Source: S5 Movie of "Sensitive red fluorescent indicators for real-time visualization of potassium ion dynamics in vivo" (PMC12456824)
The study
The authors engineer red potassium sensors by inserting a bacterial potassium-binding protein into the red fluorescent protein mApple, and test them in purified form, cell lines, cultured neurons and astrocytes, brain slices and mice.

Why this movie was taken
It is part of testing one sensor, RGEPO1, in primary cortical astrocytes from newborn C57BL/6 mice. The cells were transfected with Asp-RGEPO1, which carries a leader peptide and a membrane anchor meant to display it on the outer cell surface. Red is RGEPO1, designed to change brightness when it binds potassium. A series of KCl buffers, from 0 to 50 mM, is applied to the cells, by an automated perfusion system according to the text. The times of the buffer changes are not given. Single red channel, one panel, inverted wide-field microscope, 20–25 °C. The printed clock runs from 0 to 3933 s, about 3 s per frame, but many frames appear to be repeats, so the true interval is uncertain. Scale bar 20 µm.

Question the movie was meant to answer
Does the red signal at the astrocyte surface change as external potassium is changed, and if so how, when and where?

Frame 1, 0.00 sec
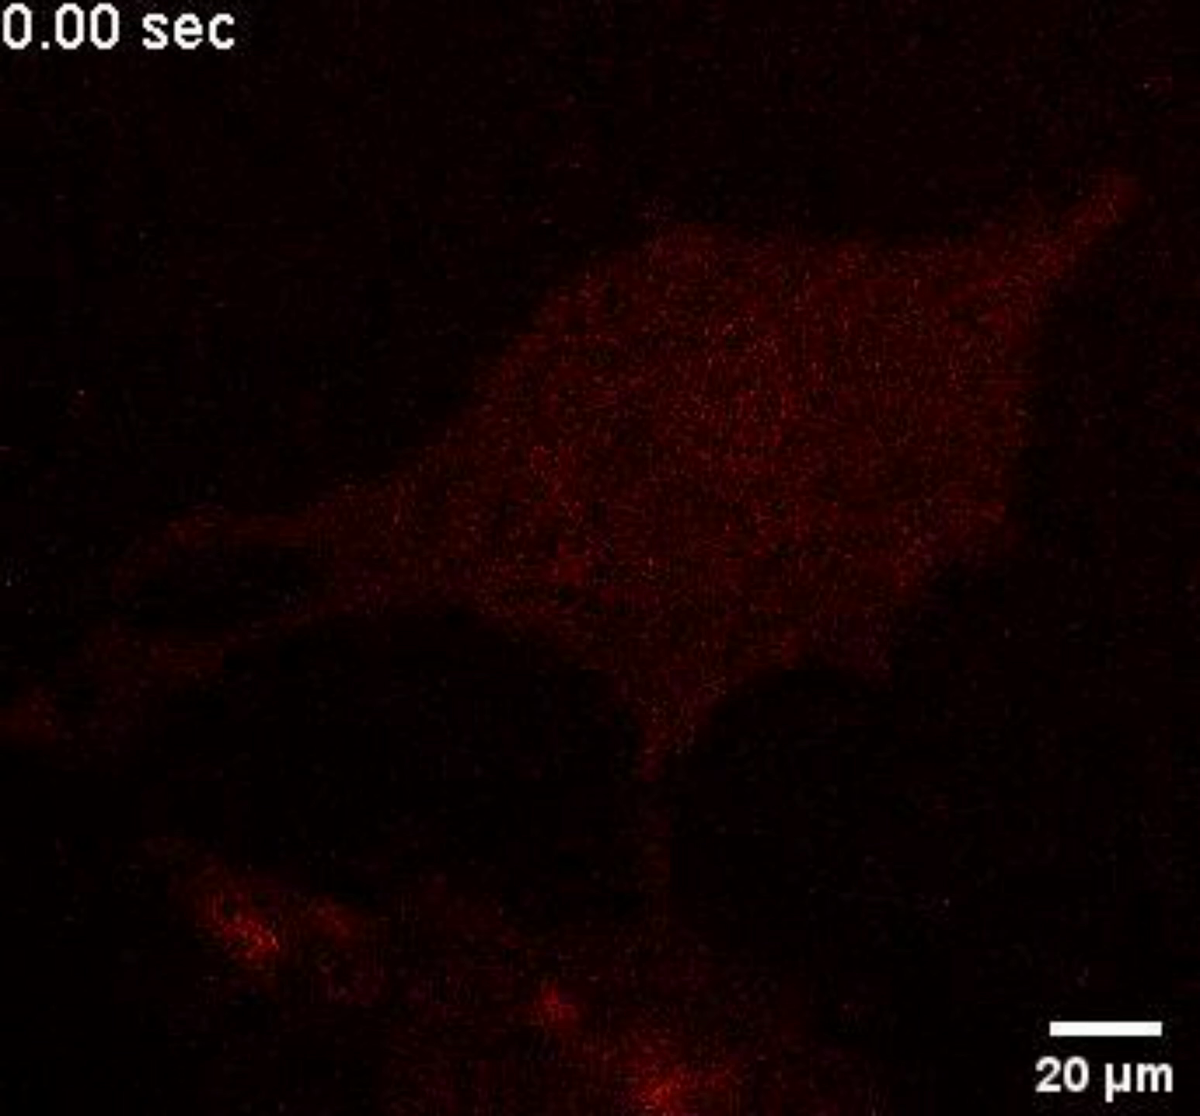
The cell is a cultured cortical astrocyte, spread into a flat sheet roughly 100 µm across, with tapering processes at its corners, one of them reaching toward neighbouring cells. In the brain, astrocytes take up the potassium that active neurons release, largely through Na⁺/K⁺-ATPase and Kir4.1 channels, and keep resting extracellular potassium near 3 mM. Here the astrocyte mainly serves as a scaffold: it displays RGEPO1, intended to face the bath. When the bacterial potassium-binding domain captures an ion, its change of shape should alter the surroundings of the mApple chromophore and so its brightness. Stepping KCl from 0 to 50 mM tests whether the sensor follows external potassium across and beyond the physiological range.

At the start RGEPO1 is faint but present over the whole cell and out into its processes, with no obvious dark nucleus, as expected if it coats a thin, spread membrane. Wide-field imaging cannot separate this from sensor inside the cell, however. The dimness would fit mostly potassium-free sensor in a low-potassium buffer, but low expression could look the same. Neighbouring cells hold a few brighter patches, probably thicker regions or sensor retained in the secretory pathway, which bath potassium might not reach directly.

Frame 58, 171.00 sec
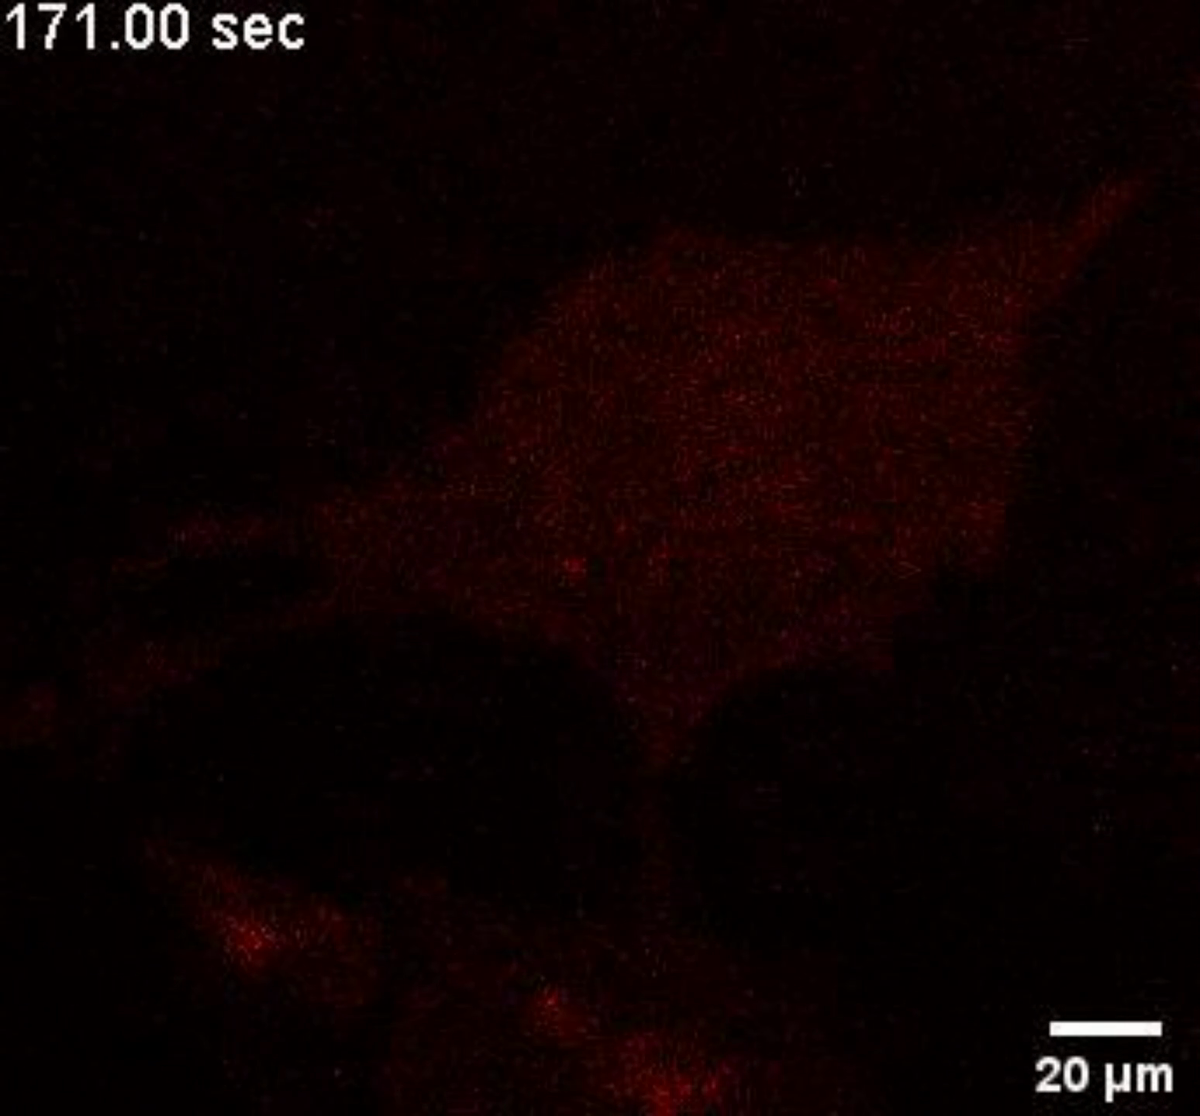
RGEPO1 holds a low signal across the astrocyte for nearly three minutes. The first frame is somewhat brighter, together with the cell-free background; after that the signal sinks by only about 5%. Potassium binding to a sensor like this should settle within seconds, far faster than this interval, so there is no sign that potassium at the membrane has risen. No buffer change is marked, and the bath is probably still at its starting, potassium-poor buffer. The slight loss would fit mild bleaching, which is too small to confuse later changes.

The astrocyte keeps its outline and processes, with no visible swelling or retraction. A small bright spot in the lower cell body becomes clearer by about 54 s and stays in place, possibly sensor held in a vesicle or a membrane fold; it is too local to report a bath-wide potassium change.

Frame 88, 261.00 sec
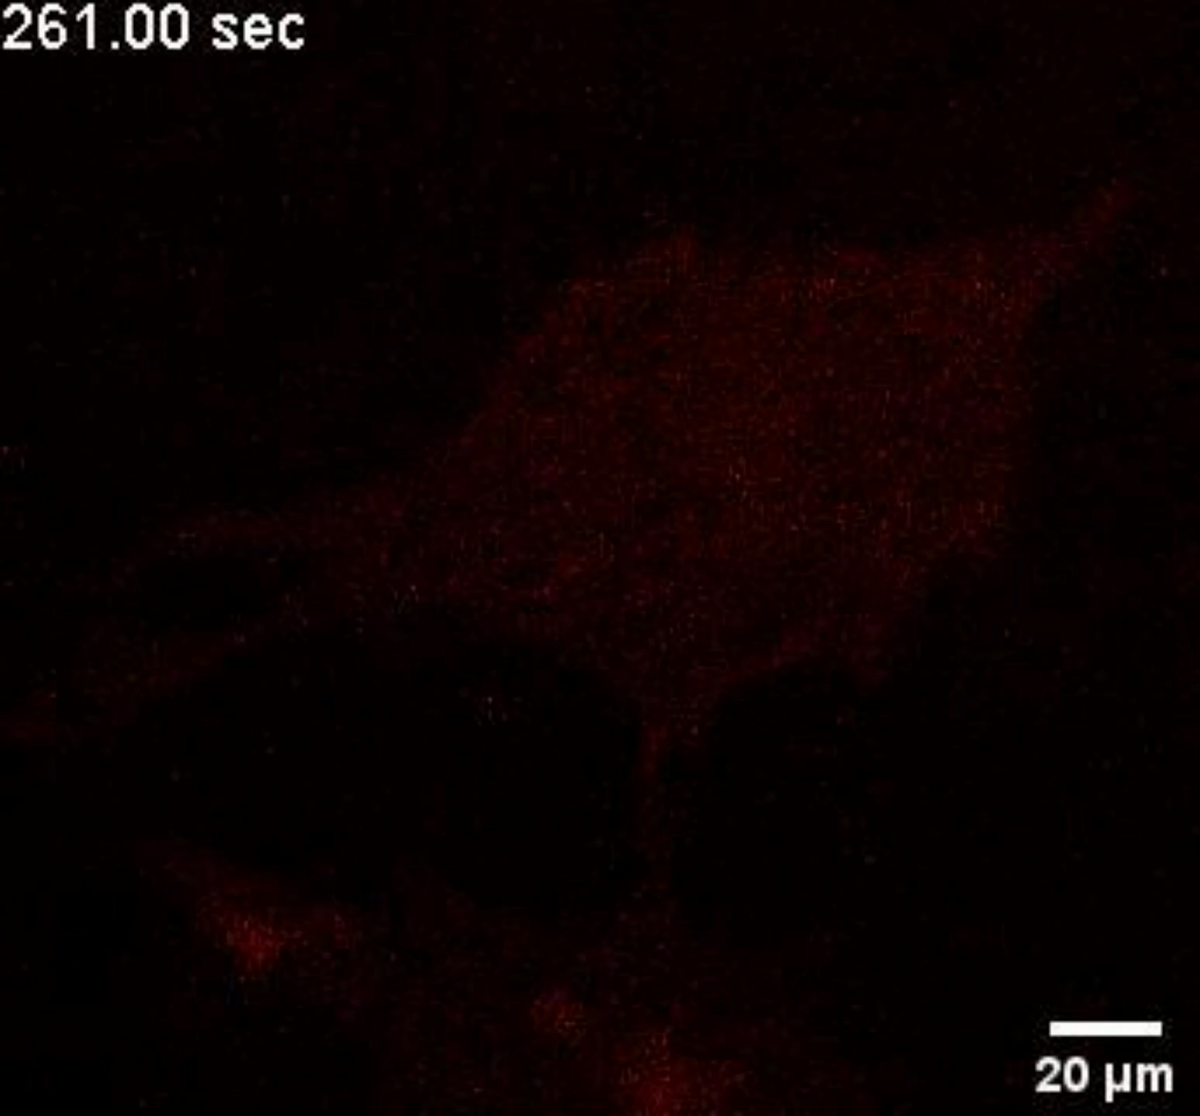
RGEPO1 still reports no potassium rise at the astrocyte: its signal stays low across the cell body and processes, drifting down by a few per cent at most. Two one-frame jumps, at 180 and 252 s, brighten the astrocyte, the neighbouring cells and the cell-free background together, the background nearly doubling. Sensor binding cannot light up empty substrate, so these are changes in illumination or detection. The dim frames at 189 and 261 s directly follow them and darken the background too, so they are not potassium unbinding or bleaching.

After more than four minutes with no buffer change marked, the simplest reading is that the bath is still potassium-poor, with most sensor unbound. A change could also be missed if much of the sensor is inside the cell, shielded from the bath; only a later response can separate these.

The astrocyte keeps its spread shape, with no visible swelling. The small spot in the lower cell body is faint in single frames but stays at the same place from frame to frame, as expected for a lasting vesicle or membrane fold.

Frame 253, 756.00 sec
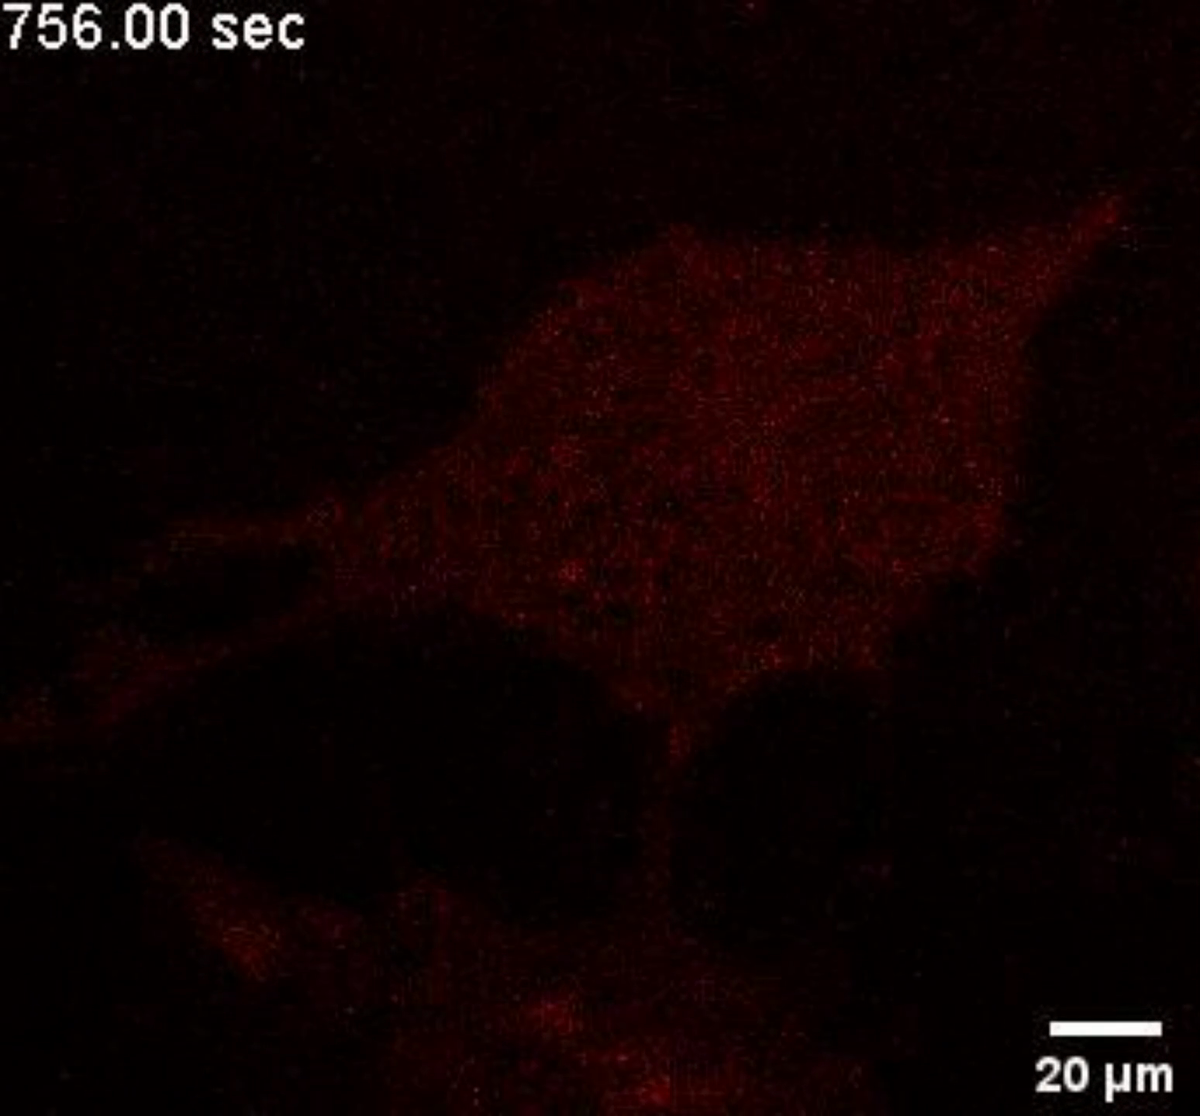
RGEPO1 begins to report a small potassium rise at the astrocyte, about 100 s after the bath is marked as switching to 0.5 mM KCl at 603 s. Its signal is flat from 270 s to about 690 s; the lower level at 261 s was a brief detection dip. It then creeps up across the cell body and the base of the left-hand processes, by about a fifth above background at 756 s, while the cell-free background stays level. A slow rise shared by the exposed surface fits the new buffer gradually replacing the old one, with a few more sensor molecules binding as potassium arrives.

The brightest patch in the left-hand neighbour does the opposite: it fades slowly from the start and faster after about 700 s. It may hold internal sensor that the bath does not reach, with a small focus shift dimming it; the astrocyte's margin is no sharper or softer than before, so such a shift is not obvious there.

The small spot in the lower cell body persists in place. The astrocyte shows no clear swelling or retraction.

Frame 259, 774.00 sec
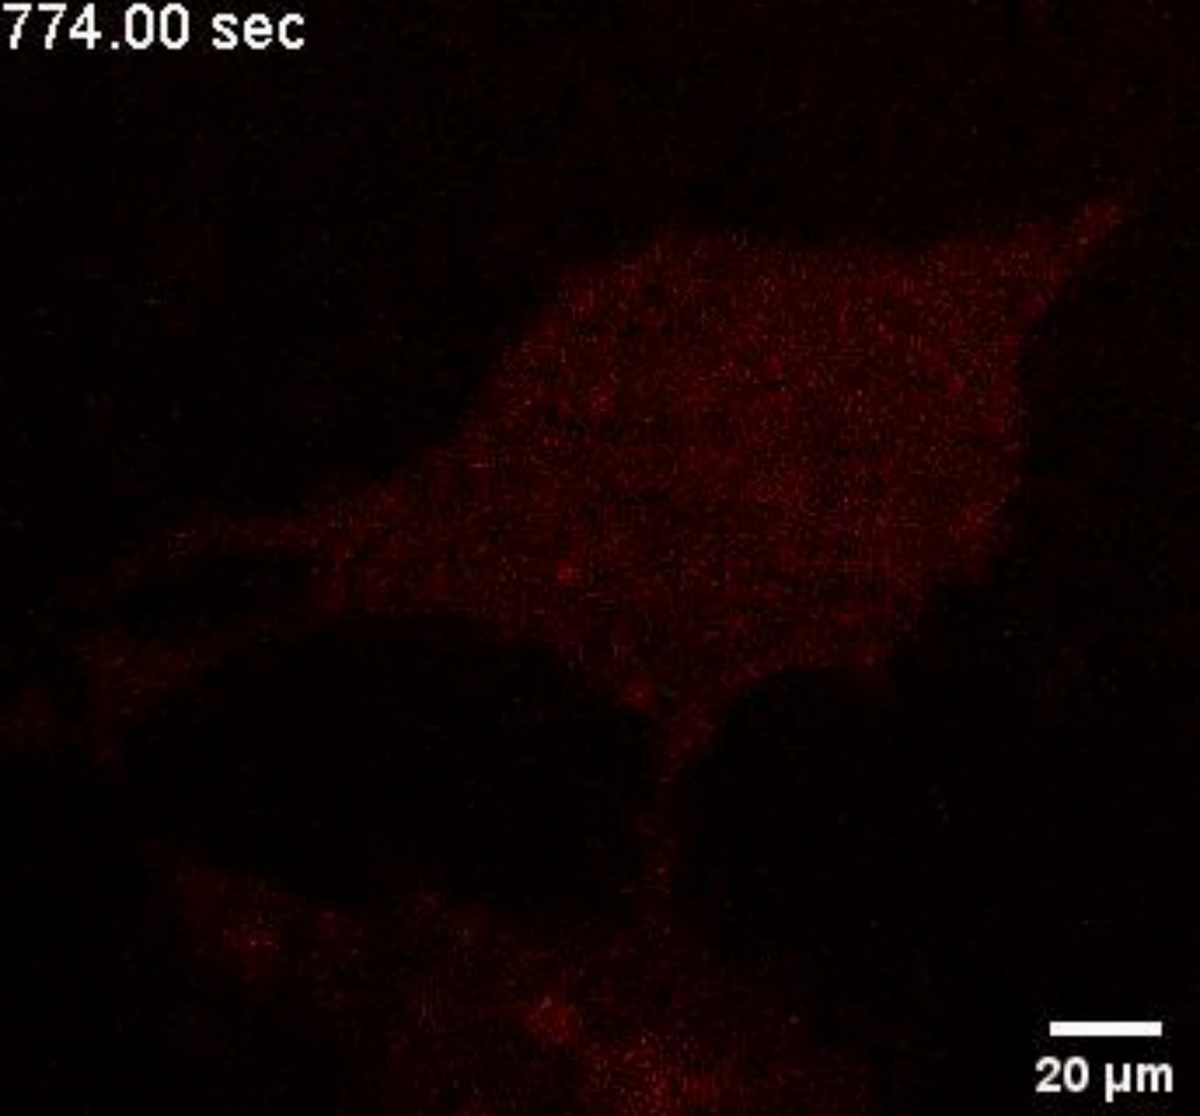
RGEPO1 is partway through the slow rise that follows the 0.5 mM mark, but these 18 s are too short to show it clearly. Its signal dips at 765 s and returns to the 756 s level at 774 s across the body and processes. The cell-free background falls by about a quarter at 765 s and is still slightly low at 774 s, so the dip is in detection rather than potassium unbinding, and a small gain at 774 s may be masked. Since binding should settle within seconds, a climb this gradual probably tracks the exchange of the bath.

The left-hand neighbour's brightest patch keeps fading while the sheet beside it does not, so the two are not reporting the same thing; internal sensor leaving focus is one possibility. The spot in the lower cell body is diffuse at 765 s and compact again at 774 s, in the same place, which supports a lasting vesicle or membrane fold. The astrocyte keeps its shape, with no sign of swelling.

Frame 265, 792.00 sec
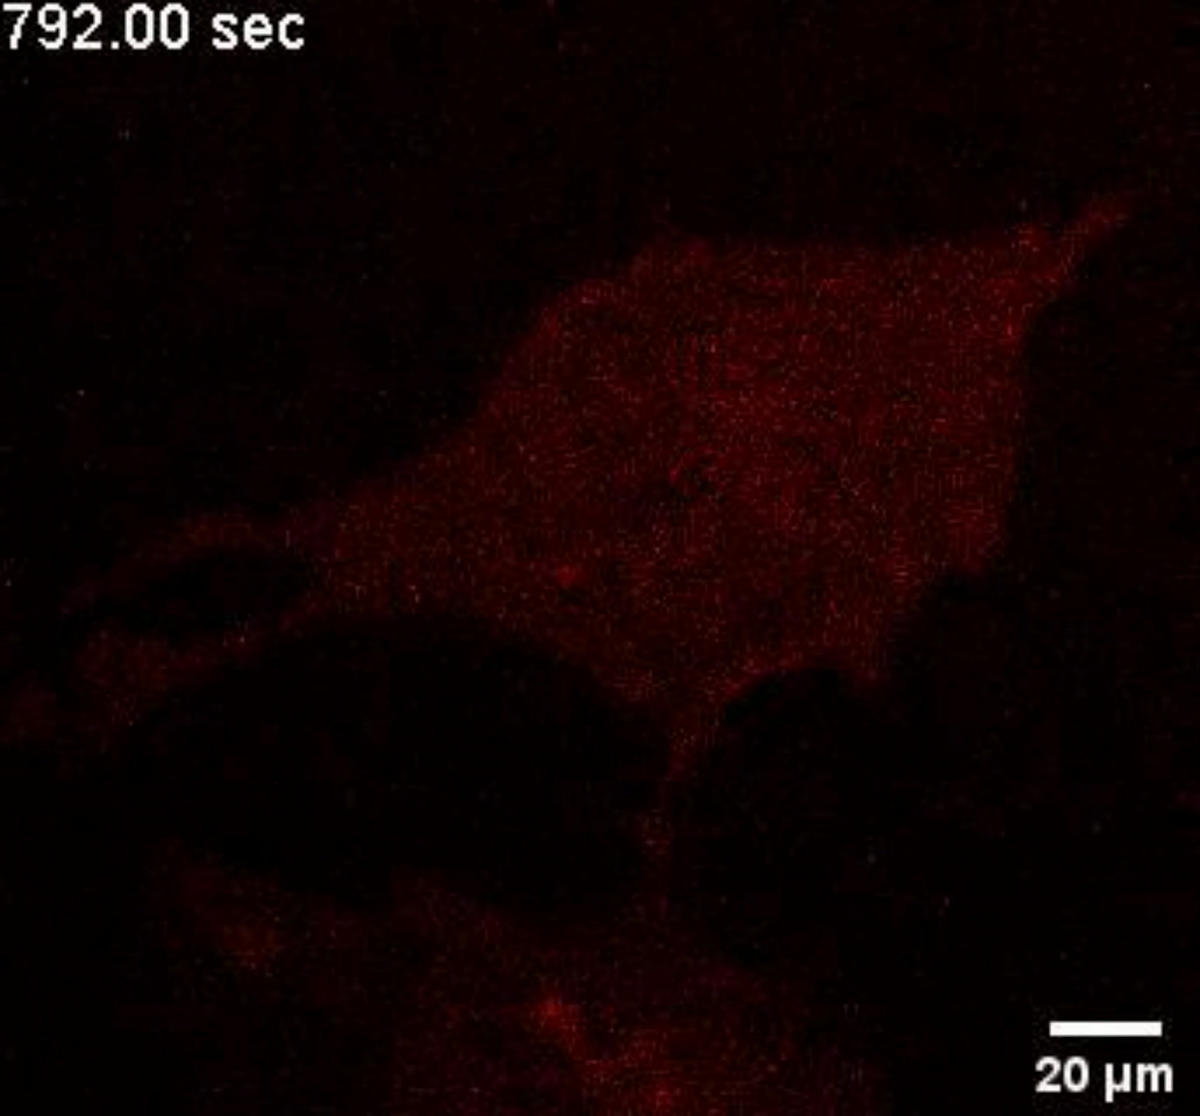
RGEPO1 reports a further small potassium rise at the astrocyte once a one-frame jump is set aside. At 783 s the astrocyte, the neighbouring sheet and the cell-free background all brighten together, the background about doubling, so this is a change in illumination or detection and not a pulse of potassium. At 792 s the background is back to normal, yet the astrocyte stays about 15% brighter than at 774 s once background is allowed for, in the body and in the left-hand processes, and the neighbouring sheet gains in proportion.

That residual gain continues the climb that began around 700 s and fits buffer with 0.5 mM potassium still replacing potassium-free buffer at the membrane. Some of it could be recovery from the slightly low detection at 774 s, so it needs to continue. The left-hand neighbour's patch does not share it. The astrocyte keeps its shape, and the spot in its lower body stays in place.

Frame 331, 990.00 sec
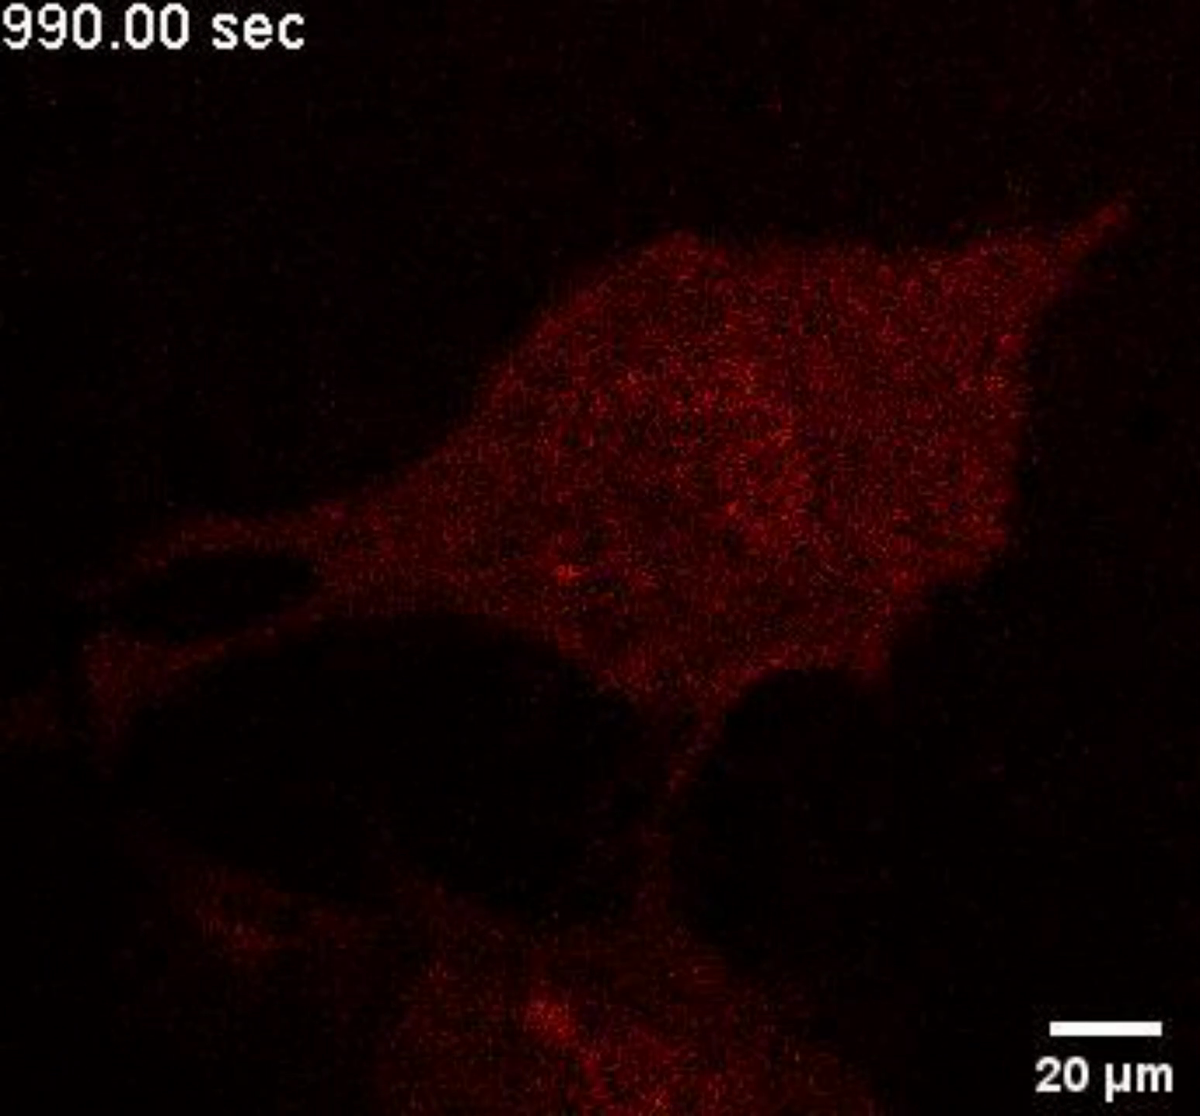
RGEPO1 completes its first clear step: the astrocyte's signal climbs from 792 s to about 870 s and then holds to 990 s, at about twice its starting level above background. Brief dips, as at 819, 837 and 981 s, are shared by the cell-free background, which otherwise stays level, so added light does not explain the step. The only buffer marked so far is 0.5 mM KCl, at 603 s, so this is probably the response to it. Binding should settle within seconds; a half-rise about three minutes after the mark therefore probably reflects slow delivery and mixing of the buffer.

The gain is proportional everywhere. The central, probably perinuclear patch becomes easier to see but brightens by the same factor as the rest, as expected if it is a thicker region carrying more membrane. The neighbouring sheet also doubles, so its sensor is as exposed to the bath as the astrocyte's. Only the left-hand neighbour's bright patch, which had faded before, does not follow. The astrocyte keeps its outline, with no clear swelling.

